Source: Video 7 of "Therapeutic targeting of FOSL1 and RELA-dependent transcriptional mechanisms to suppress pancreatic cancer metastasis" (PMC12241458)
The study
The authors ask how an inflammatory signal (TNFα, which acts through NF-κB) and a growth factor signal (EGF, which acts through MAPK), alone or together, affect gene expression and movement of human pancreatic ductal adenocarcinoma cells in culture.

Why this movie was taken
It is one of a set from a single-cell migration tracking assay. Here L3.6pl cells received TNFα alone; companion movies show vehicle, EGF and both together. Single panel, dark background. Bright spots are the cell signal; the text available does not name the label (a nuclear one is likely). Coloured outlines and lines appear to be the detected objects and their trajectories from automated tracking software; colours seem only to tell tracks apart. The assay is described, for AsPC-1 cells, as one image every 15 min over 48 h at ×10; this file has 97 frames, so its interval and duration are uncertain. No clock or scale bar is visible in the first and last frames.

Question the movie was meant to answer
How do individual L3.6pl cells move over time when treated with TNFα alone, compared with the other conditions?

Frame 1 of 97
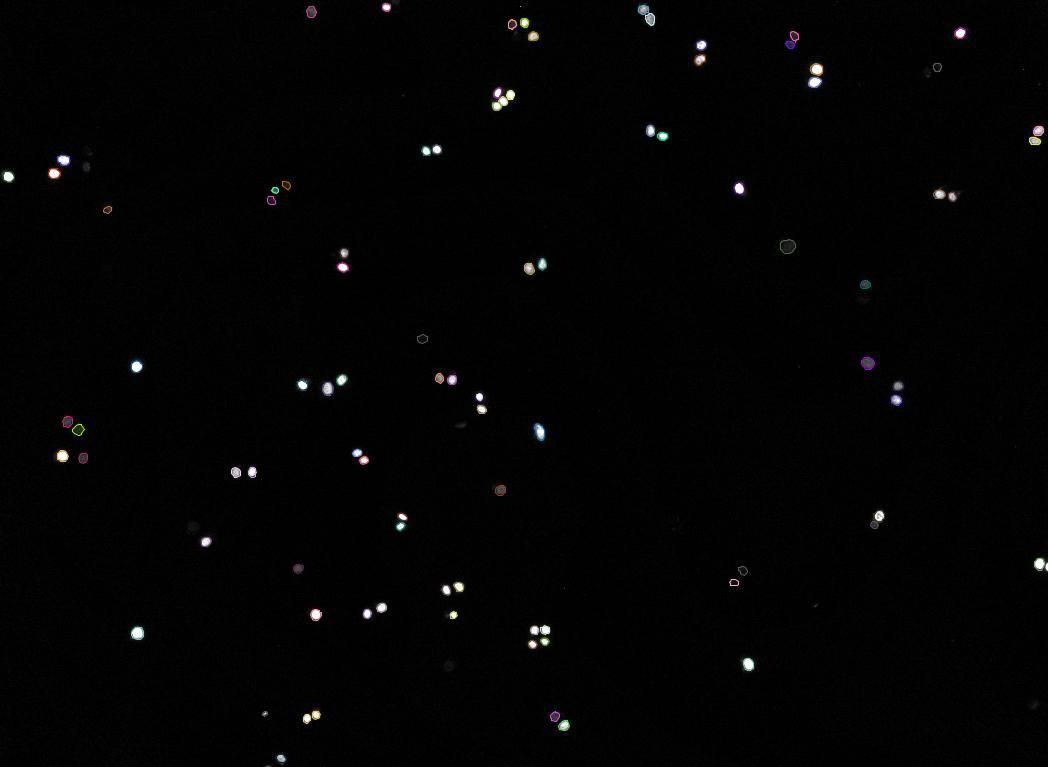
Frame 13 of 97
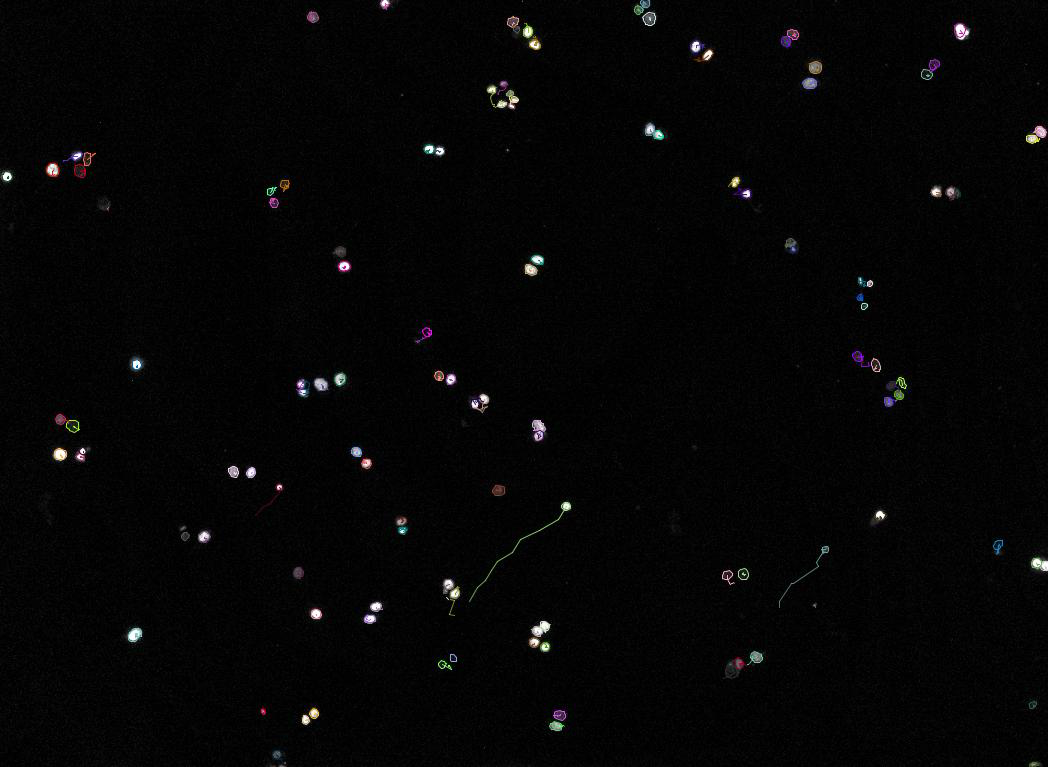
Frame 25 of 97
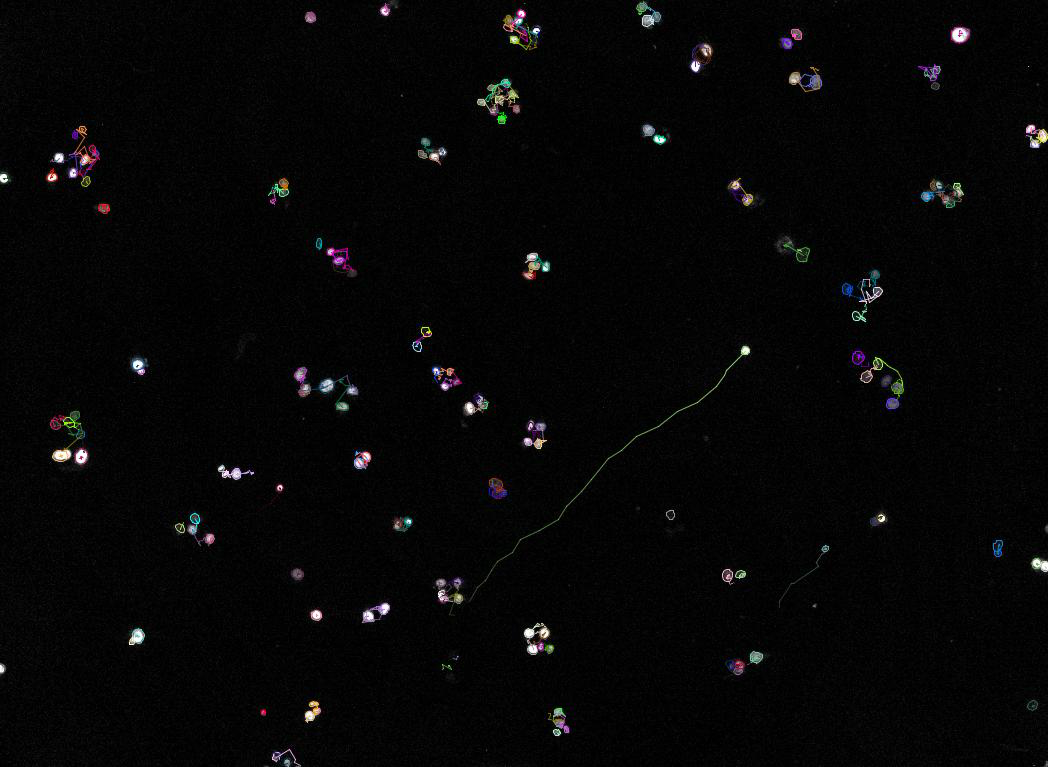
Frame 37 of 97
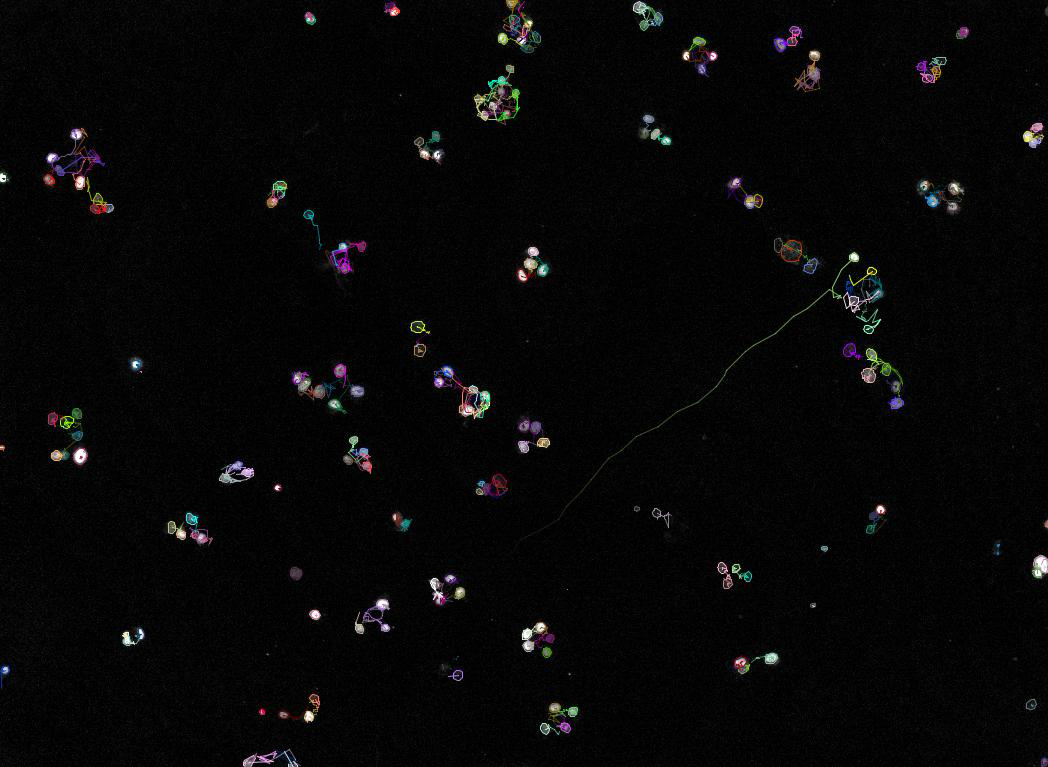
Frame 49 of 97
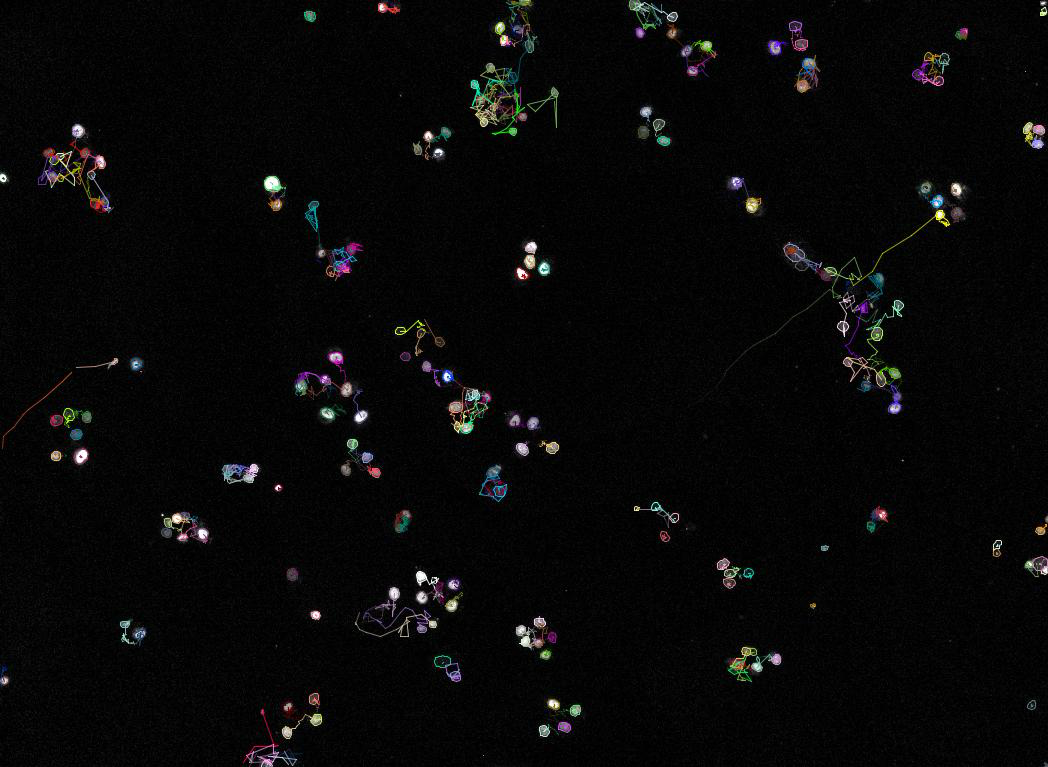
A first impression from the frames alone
Local movement under TNFα rises late, while it falls in vehicle and EGF. From the earlier measurement: steps longer than about half a nucleus rise from about 11% in the first third to 18-19% later under TNFα, fall from 6% to 4% in vehicle and from 12-13% to 7% with EGF, and rise from 16% to 26-28% with both. Inference: the slow rise fits a transcription-dependent NF-κB programme or accumulated secreted factors and matrix, whereas the EGF pattern fits an early response that fades. TNFα may supply the sustained component of the combined response. Crowding and linking errors also rise with time, so they must be excluded, although vehicle colonies also grow and do not show the rise.

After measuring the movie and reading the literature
TNFα's large cell steps persist; EGF's fade
In one field each, pancreatic cancer cells given TNFα began making more large steps within about the first quarter of the movie and went on doing so, while with EGF large steps rose at about the same time and then became rare, although net distance covered over four frames did not show this difference.

Two limits come first. There is one field per condition, so no result here is replicated, and the difference below is seen in step length but not in net displacement over four frames, where TNFα, EGF and vehicle cells end alike at 4.4-4.7 px.

The first reader reported that local movement of L3.6pl cells rises late under TNFα while it falls in vehicle and with EGF. I re-detected and re-linked nuclei in this movie, its three L3.6pl companions and two AsPC-1 movies. The thirds hold up: steps longer than about half a nucleus go 12 to 16 to 16% under TNFα, 4 to 4 to 3% in vehicle, 15 to 13 to 6% with EGF and 18 to 27 to 25% with both.

Finer bins change the meaning. TNFα cells are quiet in the first 16 frames (4.7%) and reach 18.2% in the next 16; the last third is 0.89 of that (0.68-1.20), or 0.74 at matched density (0.56-1.01). EGF rises over similar frames, but its last third is 0.36 of its early level (0.22-0.57). So the main difference is persistence, not delay. Against a clean plateau, the linking-free count and the less filtered tracks climb on to about frame 60 under TNFα before easing. If 97 frames span the stated 48 h, onset is about 8-12 h (inference).

Is it a tracking artefact? Lost links rise under TNFα, from 4 to 10%, and long steps without more net travel is what jitter would give. But sparse cells show the early rise, a count without linking shows it, and simulated linking error yields only 2-3%. Straightness under TNFα is lower than in vehicle, which fits back-and-forth stepping.

AsPC-1 supports this only in part: TNFα long steps rise early but then ease, by a third at matched density (0.66, 0.48-0.97), and net displacement falls back to the vehicle level. EGF fading was seen in 1 of 1 EGF movies opened.

The paper plots speed averaged over the movie (Fig. 2F) and end-point tracks (S2E); I saw no time course. That EGF-driven motility needs transcription to persist is stated for prostate carcinoma (PMC2360627). The cause here, whether an NF-kB programme, secreted factors, EGF depletion or settling, is untested. Replicate fields, medium exchange and a second EGF dose would decide.

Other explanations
1. Linking or detection error: lost links rise in TNFα and net displacement does not follow the long steps, which is what jitter or swaps would give. Against: sparse cells, the linking-free count, and simulated error of 2-3%. The simulation assumes 10% dropped and 10% false nuclei. About 0.15 as main cause, more as contributor.
2. Shared settling period: EGF, both and AsPC-1 TNFα also start low; vehicle changes slightly (linking-free 8 to 12%). About 0.35 as contributor to the early rise.
3. EGF decline is crowding: the fall is larger at matched density (0.26). About 0.15.
4. EGF depletion or receptor down-regulation against a lasting TNFα programme: cannot be separated.
5. Field-to-field chance: within-field bootstrap cannot exclude it. About 0.3.
6. Floating debris with long straight tracks: not removed by a dedicated filter. By eye one such object moves about 15-20 px per frame, around the gate, so it could add at most about one step per frame; too few to make the rise (inference).

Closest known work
Nearest opened: PMC12241458 (source; passages, Methods, three figures): time-averaged speed in these cells, TNFα above EGF above vehicle; what is left as new is only the time course of long steps.
PMC2360627 (passages opened): EGFR-driven motility in prostate carcinoma needs de novo transcription to persist beyond a few hours. Same idea of persistence as a separate step; different cells, and no TNFα time course in the passages read.
Not opened, search openings only: PMC11828472 (EGFR-VAV2-Rac1 migration signal sustained in endosomes), PMC3459943 (almost immediate EGF ruffling response), PMC5308711 (TNFα and lung cancer cell migration), PMC4670727 (EGF biases to transient ERK in PC-12).
Eight searches gave no paper comparing TNFα and EGF single-cell speed against time; the search covers titles and abstracts only.

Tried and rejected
A first detector put false nuclei on track crossings and was replaced; two runs gave no usable output. Division steps, dim nuclei, density and linking error were tested and do not by themselves remove the long-step contrast, but the track-start filter cuts the TNFα last/first ratio from 1.79 to 1.32, with an interval touching 1. A late TNFα rise was not found in AsPC-1. The sustained-versus-fading contrast was not found in net displacement, so a claim about net migration is withdrawn. An interval change was not tested beyond the absence of a shared jump in 8-frame bins. My earlier statement that debris lies above the linking gate is withdrawn.

